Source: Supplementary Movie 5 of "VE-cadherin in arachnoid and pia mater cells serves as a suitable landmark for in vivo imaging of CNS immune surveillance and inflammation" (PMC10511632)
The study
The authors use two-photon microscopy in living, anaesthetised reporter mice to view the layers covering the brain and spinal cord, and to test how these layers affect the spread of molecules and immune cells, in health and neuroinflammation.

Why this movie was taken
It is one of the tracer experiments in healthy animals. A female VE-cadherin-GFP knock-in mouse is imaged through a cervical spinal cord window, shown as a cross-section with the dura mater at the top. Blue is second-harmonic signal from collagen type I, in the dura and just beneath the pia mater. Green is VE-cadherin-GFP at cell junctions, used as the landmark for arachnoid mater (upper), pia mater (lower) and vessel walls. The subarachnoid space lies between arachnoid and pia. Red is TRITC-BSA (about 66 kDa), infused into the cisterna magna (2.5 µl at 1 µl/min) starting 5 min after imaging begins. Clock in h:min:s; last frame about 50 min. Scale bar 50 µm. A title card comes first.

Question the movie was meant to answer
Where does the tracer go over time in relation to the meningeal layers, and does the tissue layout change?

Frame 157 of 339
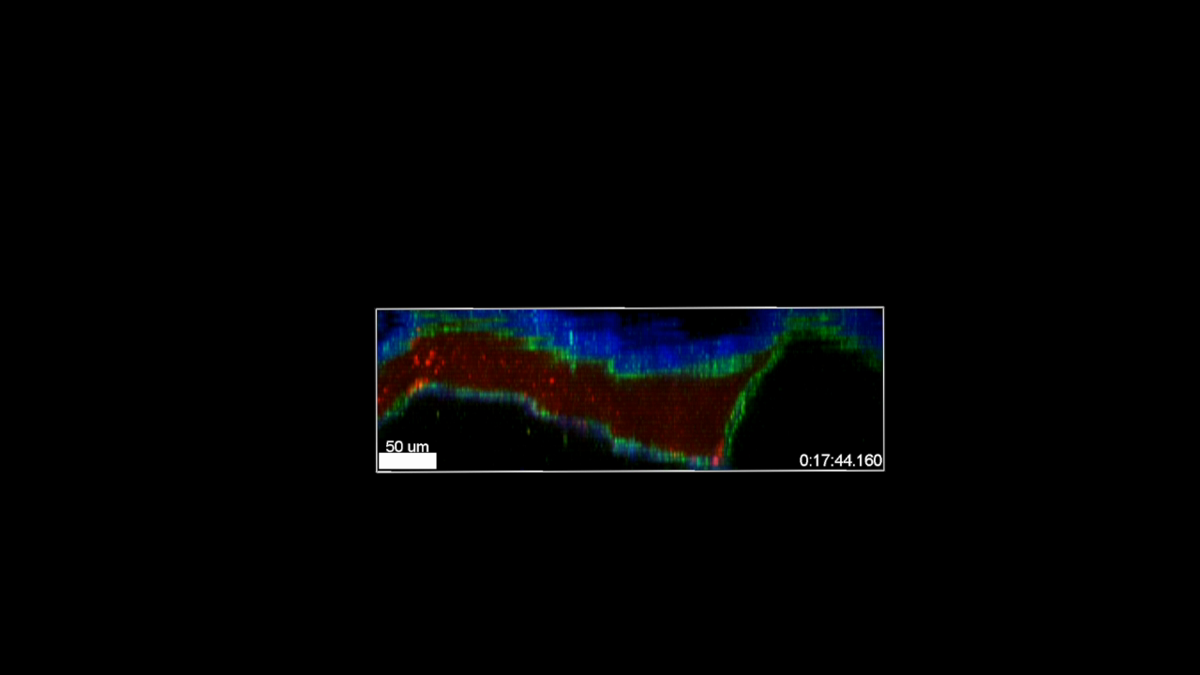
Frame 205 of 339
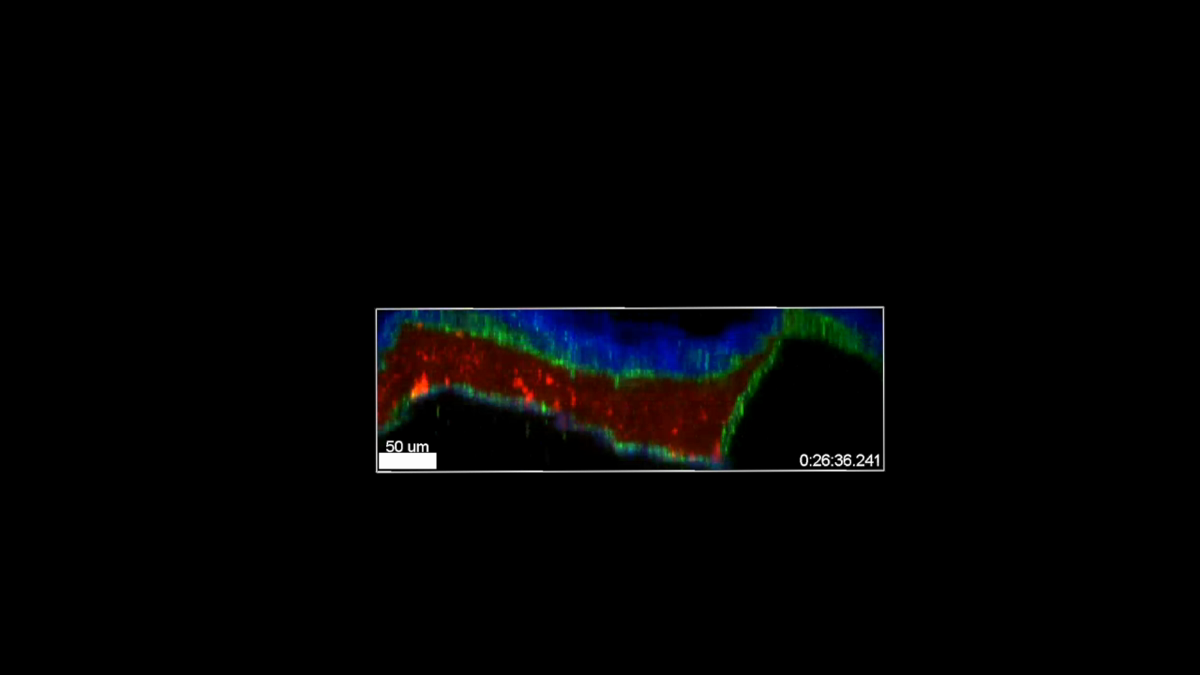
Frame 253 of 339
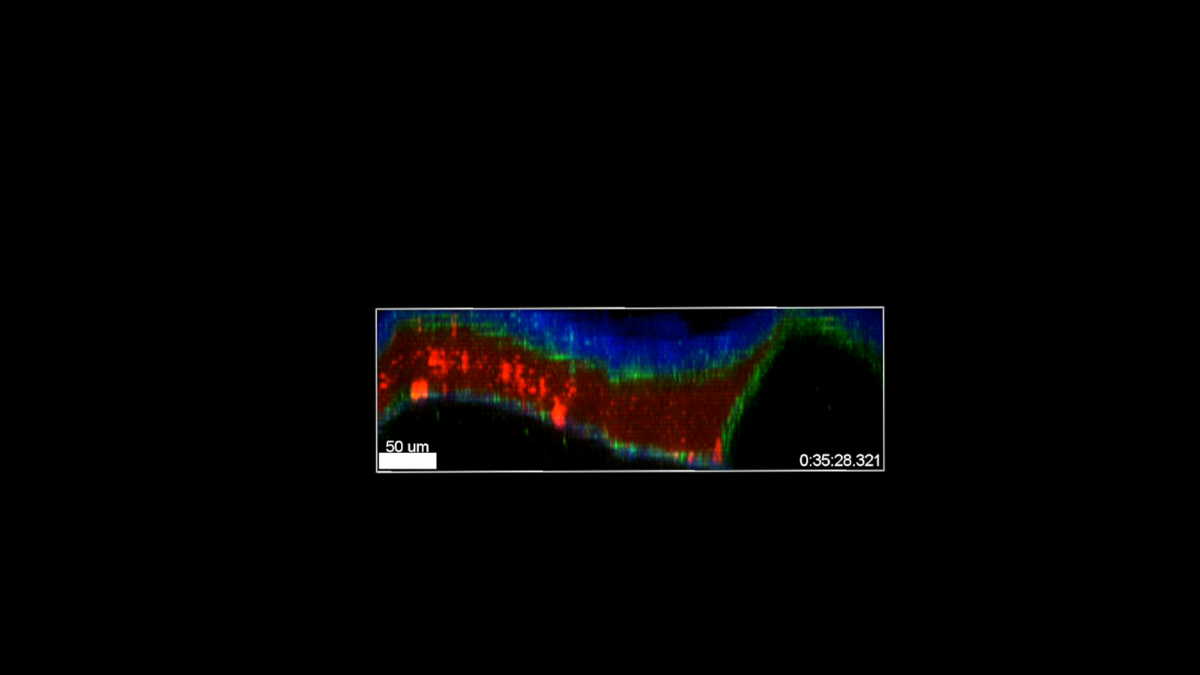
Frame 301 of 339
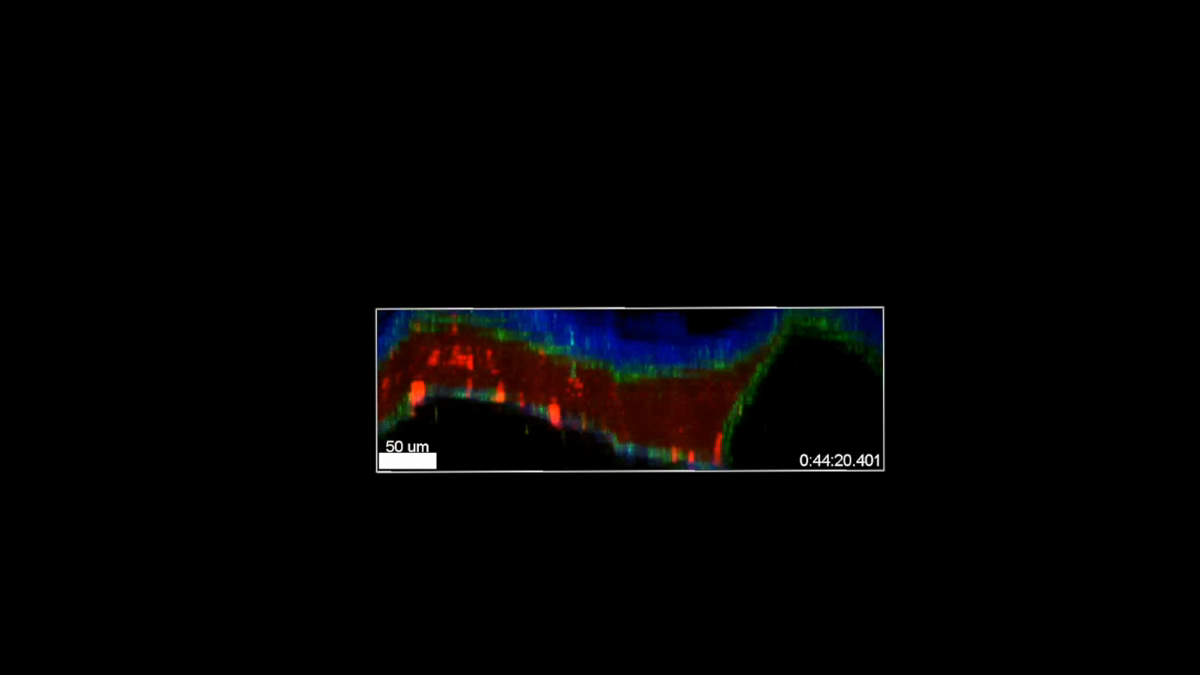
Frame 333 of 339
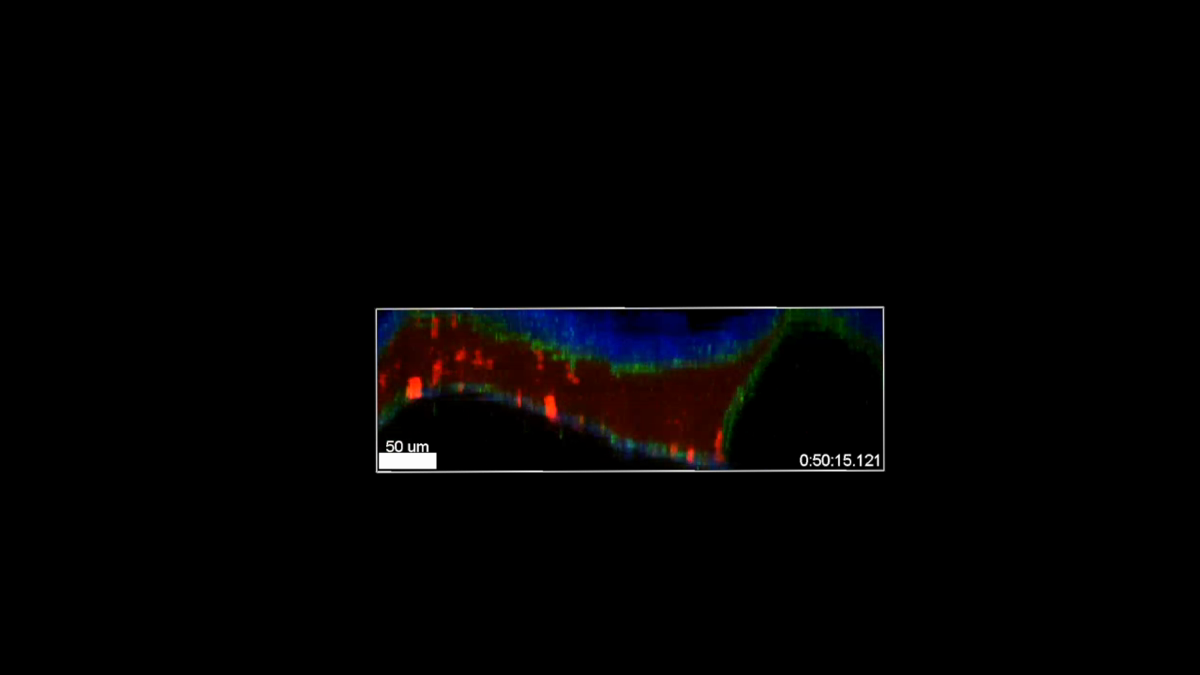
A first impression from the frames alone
Bright TRITC bodies concentrate in the newly opened part of the space and largely spare the pocket that was already open. Frames: many bodies appear over the shoulder up to about the GFP-positive strand, where membranes had been apposed at baseline, while mid-fluid in the old pocket stays mostly smooth although equally bathed in tracer. Bodies in the pocket are mainly along the pia and the vein's foot. The notes do not draw this link. Inference: separating the layers may expose sticky matrix, stretched trabeculae or resident or released cells that capture albumin; differing flow or trabecular density is an alternative.

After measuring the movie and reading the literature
Albumin bodies fill only the newly opened space
In one mouse, bright cell-sized bodies loaded with injected albumin filled the middle of the fluid space almost only where the membranes had just come apart, while the part that was already open stayed nearly clear although the dissolved tracer reached both; why is unknown.

What is untested comes first. This is one movie of one mouse, with no macrophage marker and no second healthy albumin recording. The location of the bodies is seen; what they are and why they are there is not.

The fluid space around the mouse spinal cord is wide beside the dorsal vein and nearly closed further out. The closed part opens between 5.9 and 7.4 min, before visible tracer at 11.8 min. Albumin then fills both parts. Bright bodies occupy mid-fluid more in the former closed part than in the pocket at 21 of 21 time points, more than fivefold in 20 and tenfold in 17. Eight of eight tissue blocks on one side hold them and none of five on the other exceeds about 1%. Depth matching, four thresholds and a spike-in test leave this standing. Dissolved tracer rises together in both parts. Along the pia the two parts are similar, so the difference is confined to mid-fluid.

Three results limit the interpretation. First, from 20.7 to 39.9 min the edge sits beside a GFP-positive strand in 14 of 14 time points, but in the last seven the bodies thin out near the strand and the steepest edge moves away. Second, strand and apposed zone end almost at the same place, and a small gap had already opened just beyond the strand by 3.0-5.9 min; 'newly opened' and 'beyond the strand' cannot be separated. Third, mid-fluid bodies are unstable, and their coverage peaks near 35 min and falls while shoulder pial coverage rises. That fits moving or settling cells or clumps better than fixed ones.

The paper reports the bodies as consistent with border-associated macrophages, and shows the uneven pattern in Fig. 7A without comment. It separately reports widening on infusion, greater width by the vein, and trabeculae. Comparison panels pull both ways: a 10 kDa animal opened without mid-fluid bodies, while an EAE animal given BSA, already open, shows none; tracer, disease and display differ. The nearest outside paper I opened links pial coverage to macrophage density and tracer phagocytosis in brain. What is left as new is the lateral-versus-pocket difference.

My judgement: the pattern is real in this animal. Pre-existing anatomy, with phagocytes among connections in the lateral space, is the most likely reading at about 45%; mobile cells or trapped clumps are a serious rival. That separation itself creates capture remains possible but unsupported. A top view, a macrophage marker and more albumin-infused animals would decide.

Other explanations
1. Separation itself exposes sticky matrix or releases cells (first reader), about 17%. For: body zone and apposed zone end within about 10-15 px of each other; opening precedes tracer; the one other BSA animal shown, with SAS open beforehand, has no visible bodies (Fig. 8A), though it is diseased, bright and cropped near the vein. Against: strand and apposition borders coincide and cannot be separated; just left of the strand a 9-16 µm gap already existed at 3.0-5.9 min, yet that region has among the highest density; the 10 kDa animal in Fig. 7A opened from a narrow SAS with no mid-fluid bodies, with a different tracer.
2. Albumin clumps, or mobile cells, carried by CSF and held in a mesh, about 28%. For: instability, rise and fall, pial gain, late loss near the strand; none in the dextran rows of Fig. 7A. Against: no clump is seen entering; no bodies in the EAE BSA animal, which would be expected if the tracer itself clumps.
3. Unequal tracer delivery, under 3%: fluid 13 against 15 grey levels at 13.3 min, 68 against 52 at 20.7 min; far too small.
4. Depth loss, display or projection, about 7%: depth matching and spike-in argue against loss; rendered slab thickness is unknown, so bodies may lie on structures elsewhere in it.

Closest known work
Nearest: PMC10511632 (source, opened): same bodies, SAS widening and trabeculae. Left as new: the lateral-versus-pocket difference in mid-fluid, and its match to the zone apposed before infusion, in one animal.
PMC9259669 (opened, passages): mouse brain, cisternal tracer; pial coverage of periarteriolar spaces correlates with macrophage density and tracer phagocytosis. Same idea that local leptomeningeal architecture sets where tracer is taken up; differs in organ, vessels, histology, no opening.
PMC10722698 (opened, passages): brain SAS membrane hosting LYVE1+ macrophages, reported fused with arachnoid in spinal cord; no such uptake map.
PMC12489351 (opened, passages): leptomeningeal macrophages and CSF drainage; not this pattern.
PMC11520187 (opened, passages): spinal CSF flow and fibrin aggregates in EAE; not this pattern.
PMC11149175 (seen in search only): commentary questioning an outer SAS.

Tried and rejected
Rejected: depth loss, missed pocket bodies (180/180 spike-in), threshold choice (four cuts), late tracer arrival in pocket, repeated frames (35 unique time points). My first claim that the bodies stop at the strand for about 25 minutes was tested at every time point and narrowed: 14 of 21, about 19 min. Separating 'apposed zone' from 'strand' failed: borders within about 10-15 px. An automatic layer trace failed in places and was replaced by gap medians. Movies 1 and 6 could not test repetition.

